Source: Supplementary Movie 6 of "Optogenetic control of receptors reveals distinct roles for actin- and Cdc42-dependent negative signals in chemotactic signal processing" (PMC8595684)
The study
The authors put a light-activated G protein-coupled receptor (zebrafish parapinopsina) into human neutrophil-like cells (differentiated PLB-985) and measure how receptor signals reach the GTPase Cdc42. Ultraviolet/violet light switches the receptor on; green or longer light, including the imaging light, switches it off.

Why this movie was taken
It shows the centre-stimulation assay. Cells under agarose, selected as nonpolarized or slow-moving for the analysis, are imaged by TIRF at the basal membrane, every 0.5 or 1 s. One 407 nm laser pulse (4.3 µW, 10 ms) is given at the cell centre at t = 0 s; a purple circle marks the site. A membrane-anchored FRET sensor (td-Tomato/td-Katushka2) reports Cdc42 activity as a ratio, shown with a colour bar. The matching figure shows a control cell, as summed fluorescence and as FRET ratio; the movie's panel layout is not stated. Scale bar 25 µm. Title cards separate parts; one reads 'Cell 1 Fig. 5a', probably old numbering for Fig. 7a. Whether more cells follow is unsure.

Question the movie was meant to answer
Does Cdc42 activity change after a local light pulse, and if so when and where in the cell?

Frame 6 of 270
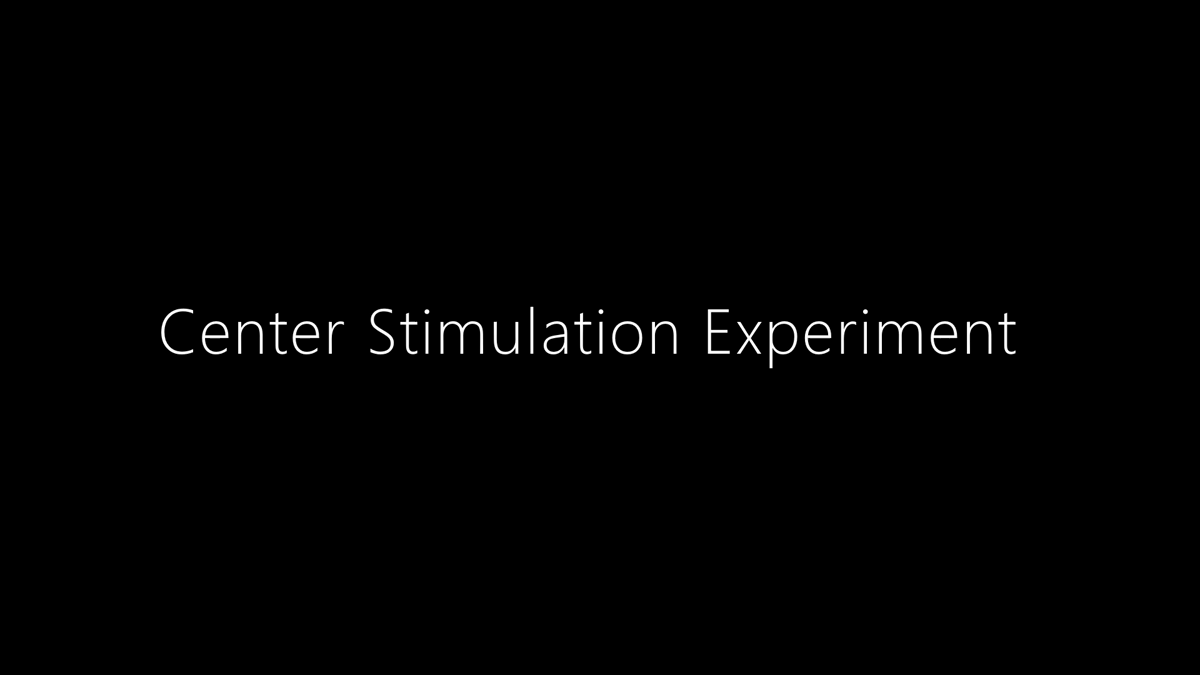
The system is a human neutrophil-like cell, which normally finds its way by letting chemoattractant receptors report where ligand is binding. In neutrophils those receptors mostly couple to Gi; the active receptor frees Gα and Gβγ, and effectors downstream load Rho-family GTPases with GTP. Cdc42 is one of these, known from other work to help place and steer the leading edge, where actin assembly pushes the membrane out. Here parapinopsin, a bistable opsin, stands in for the chemoattractant receptor: violet light switches it on, and the longer imaging light switches it off again, so a 10 ms pulse should give a signal brief in time and confined in space. The membrane-anchored FRET sensor reports the balance of Cdc42 activation and inactivation at the basal membrane.

Pulsing the centre of a cell with little polarity asks how the receptor's input is turned into Cdc42 output: whether activity rises or falls at the site, how soon, and whether the periphery responds alike. Without a strong existing front, the pattern should depend less on prior polarity.

The frame holds only the title "Center Stimulation Experiment"; no cell is visible, so resting Cdc42 activity and cell shape are still unknown.

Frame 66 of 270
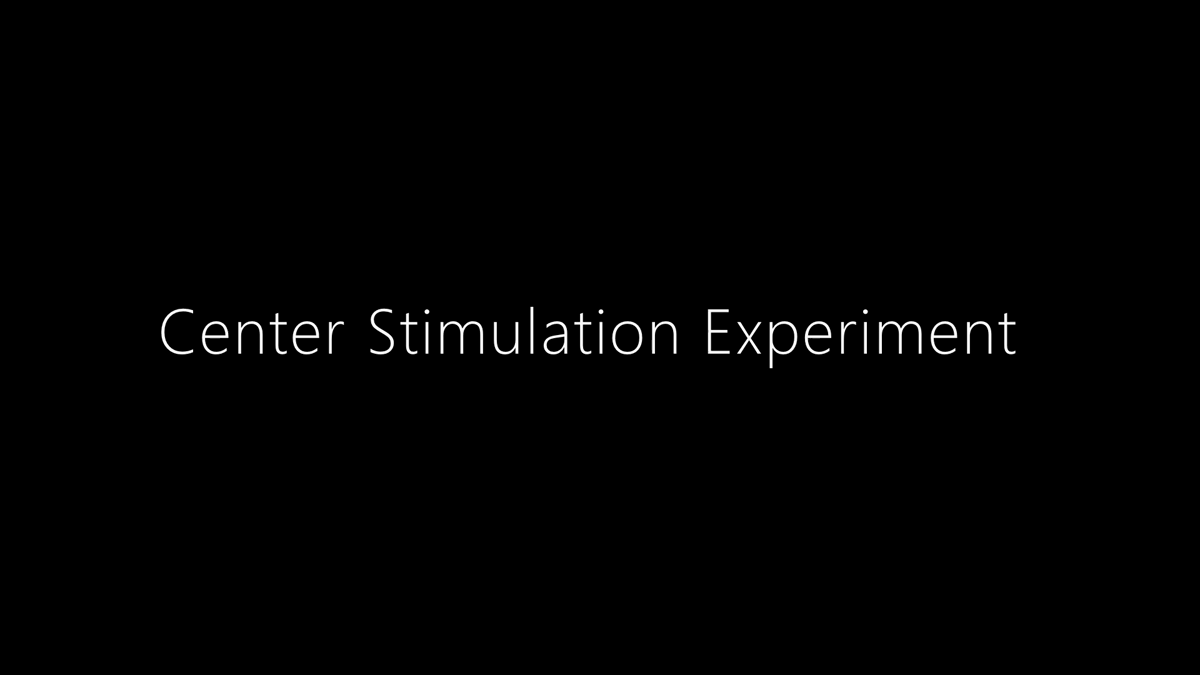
No cell has appeared yet: the title card is unchanged, so these frames say nothing about Cdc42, its resting level at the basal membrane, or any response to the pulse. The interval is presentation time and not time in the cell's life, so it should not be read as a quiet baseline or as a delay between receptor and GTPase.

When the cell does appear, the frames before the pulse will matter most. Neutrophil-like cells can show spontaneous patches of Cdc42 activity even without a stimulus, so a response to parapinopsin can be credited only if the sensor ratio departs from that background after t = 0 and in a pattern centred on the stimulated site.

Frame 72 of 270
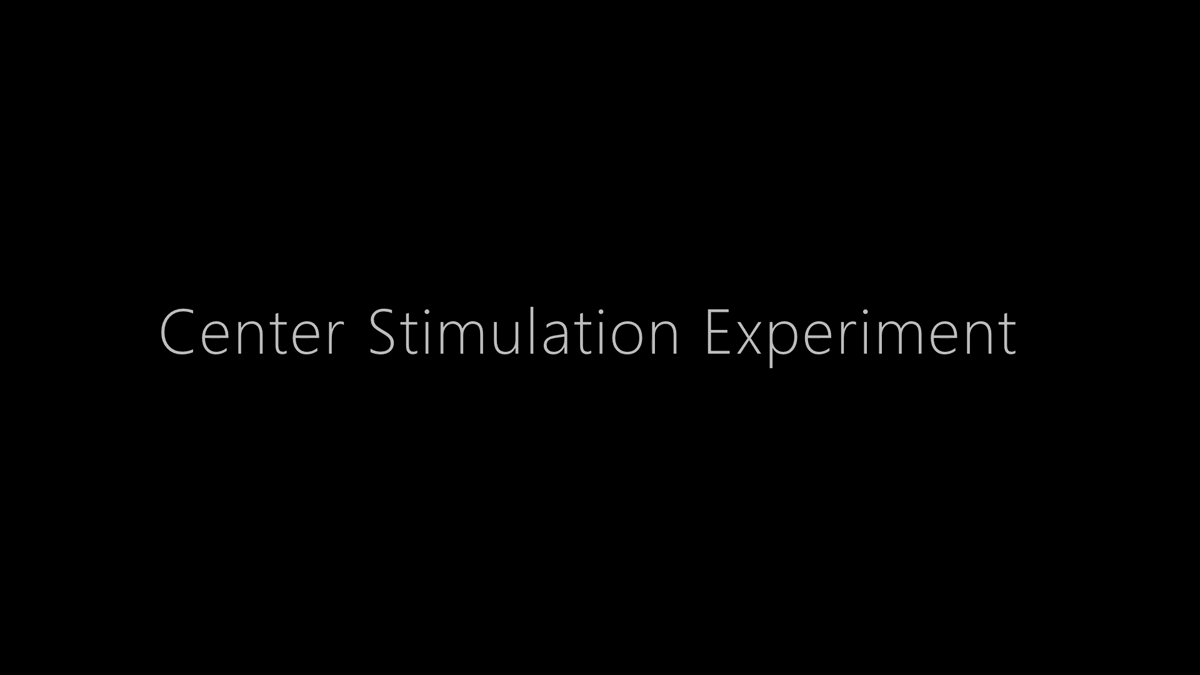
The cell is still out of view: only the title is present, now fading, so this interval adds nothing about Cdc42 activity, cell shape or the parapinopsin response. The fade belongs to the presentation and is not a loss of sensor signal; it probably means that the next card or the cell itself is about to appear.

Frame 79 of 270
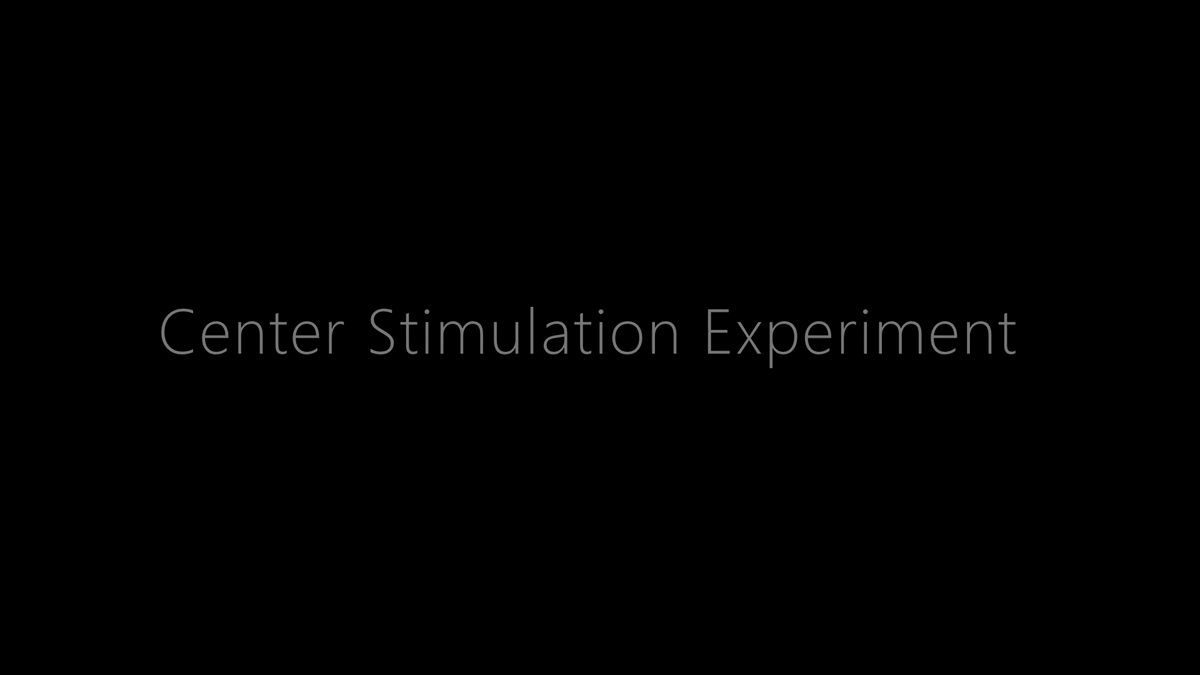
No cell is in view yet: the title goes on fading steadily, so the movie still shows nothing about Cdc42 activity, the cell's shape or its response to parapinopsin. The resting state of the basal membrane and any effect of the central pulse remain open until the cell and its sensor signal appear.

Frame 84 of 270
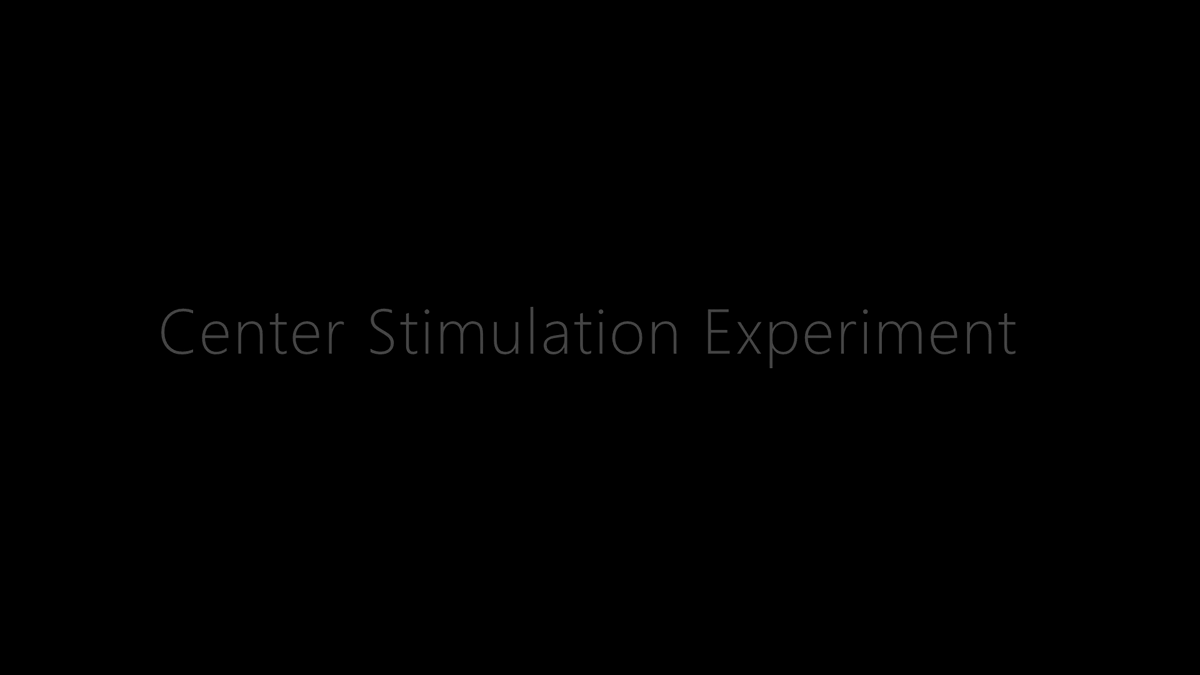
The cell has still not come into view, since only the fading title is present, so this interval tells us nothing new about Cdc42 activity at the basal membrane or about how parapinopsin signalling reaches it. Neither the resting pattern nor the response to the central pulse can be judged yet.

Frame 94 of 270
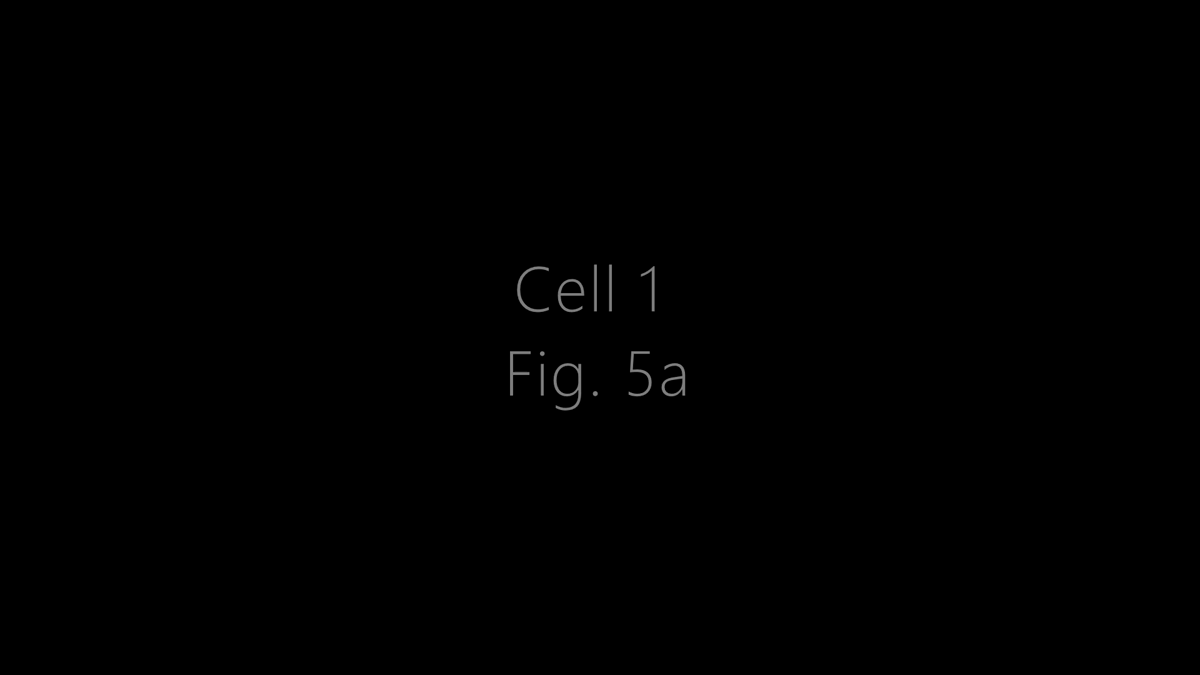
The first cell is about to be shown but is not yet in view: a card reading "Cell 1 Fig. 5a" has replaced the assay title, so Cdc42 activity, the cell's shape and its response to parapinopsin all remain unseen. What follows should be a single neutrophil-like cell, probably the control cell of the matching figure (now Fig. 7a), in which the path from receptor to Cdc42 is expected to be intact.

One cell can show how its own Cdc42 activity is arranged in space and time around the pulse, but not how much neutrophil-like cells vary. That matters because cells in such populations probably differ in how much receptor and sensor they express and in any weak polarity they already have. The word "Cell 1" hints at further cells without establishing that they follow.

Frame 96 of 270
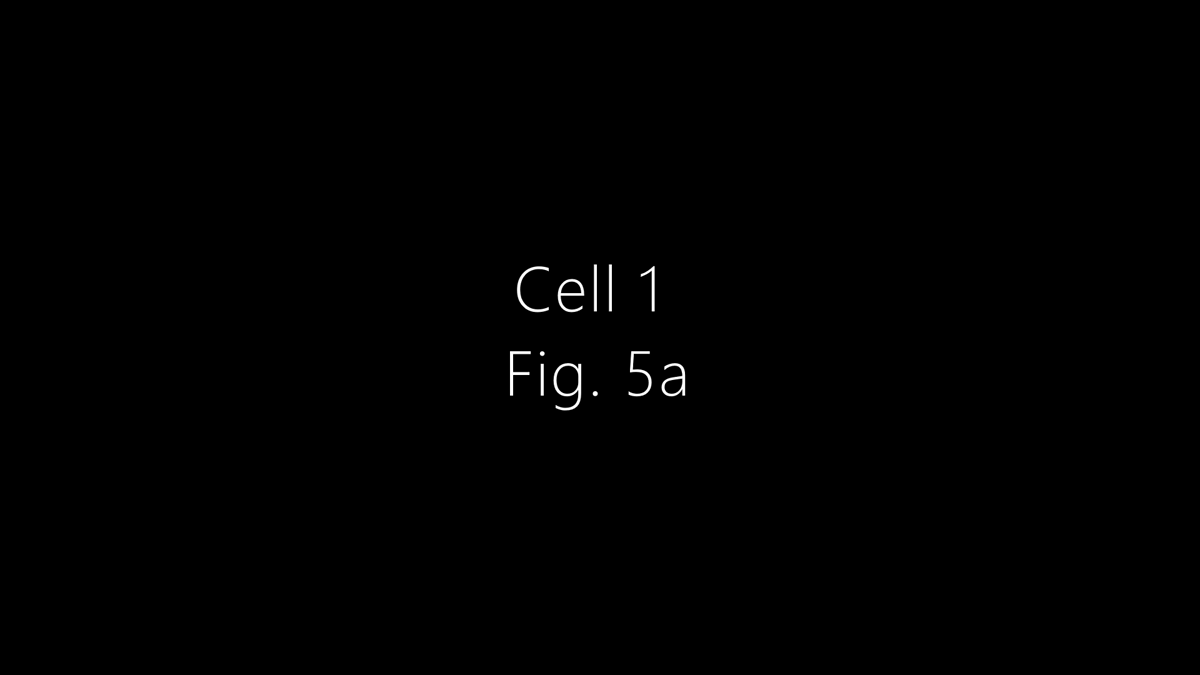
Cell 1 is still out of view: its title card has only finished fading in, so this interval adds nothing about Cdc42 activity at the basal membrane, the cell's shape or its response to parapinopsin. The brightening belongs to the card and is not a sensor signal, so the resting state of Cdc42 and the effect of the central pulse both remain open.

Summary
In this neutrophil-like cell, one brief activation of parapinopsin at the cell centre raises Cdc42 activity within about a second, most strongly around the pulsed site, and the rise is gone a few seconds later. Parapinopsin is a Gi-family receptor that violet light switches on and longer light switches off (PMC10150694). In neutrophils, Gβγ freed by chemoattractant receptors can reach Cdc42 through PAK1 and the exchange factor αPIX (PMC5625764); whether that route acts here is not something the movie reports. The assay title and the "Cell 1 Fig. 5a" card fill frames 1 to 180 and carry no cell time. Frames 181 to 270 show one cell, about 20 µm long, from t = -2 to 12.5 s in steps of 0.5 s, as summed sensor fluorescence beside the FRET ratio. Before the pulse the cell is already lopsided: a lobe at one end has the highest ratio (about 1.05 at t = -2 s, 1.03 at t = 0), and the body lies near 1.01. After the pulse Cdc42 activity climbs in the body and the lobe together, peaks at about 2 s and is back near its starting level by about 5 to 7 s. The lobe's tip then draws in by about 2.6 µm from its position at t = 0, and sensor fluorescence gathers along its rim, probably as membrane piles up or presses closer to the glass.

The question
Yes, Cdc42 activity changes after the pulse, and it rises. Nothing clear has happened at 0.5 s; at 1 s the ratio is up across most of the cell. Within about 3 µm of the site it goes from about 1.006 to 1.068 at 2 s, against pre-pulse fluctuations of 0.003 to 0.005, and falls to half its peak rise by about 4.5 s. The rise weakens with distance: about 0.054 at 3 to 4 µm, 0.038 at 4 to 6 µm and 0.023 at 8 to 10 µm. The outermost value is the least secure, because part of it continues a slow upward drift that began before the pulse. So the response is graded and centred on the site but is not confined to it, and no outward-moving wave is resolved at 0.5 s. Summed fluorescence stays roughly level while the ratio climbs, so a change in contact with the glass does not explain it. In the paper's population movie (Supplementary Movie 1), the mean ratio rises clearly only in cells given both retinal and UV, which supports the opsin as the cause. This is one cell, with no unpulsed partner in this assay, so it shows neither variability nor the effect of the laser alone.

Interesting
First, Cdc42 activity rises 8 to 10 µm from the pulse by 1 to 1.5 s, probably too soon for receptors or other membrane proteins to diffuse that far. A faster cytosolic signal could carry it, or stray violet light could switch on distant receptors; pulsing just outside the cell at graded distances would separate these. Second, no part of the body or far end falls clearly below its starting level while the centre is rising, so this cell gives no sign of a fast inhibitor acting at a distance, as local-excitation, global-inhibition models predict (PMC10150694). Later, between about 5 and 10 s, the lobe drops about 0.02 to 0.03 below its own starting level, more than the other end does. This could be delayed inhibition, but also the lobe's retraction, its changing contact with the glass or unequal bleaching; unpulsed lobed cells would show which. Third, Cdc42 activity goes on rising to about 2 s and takes seconds to decay, although the pulse lasts 10 ms and each image should switch the receptor off. Persistence downstream of the receptor is a possible reason, and changing the delay to the first image would test it. Fourth, a small extension appears from about 3.5 s at the end far from the lobe, with a high ratio, but its fluorescence is under a fifth of the cell's mean. Ratios in such dim edges are prone to artefact (PMC8418531), so it is not yet evidence of a new Cdc42-driven front.

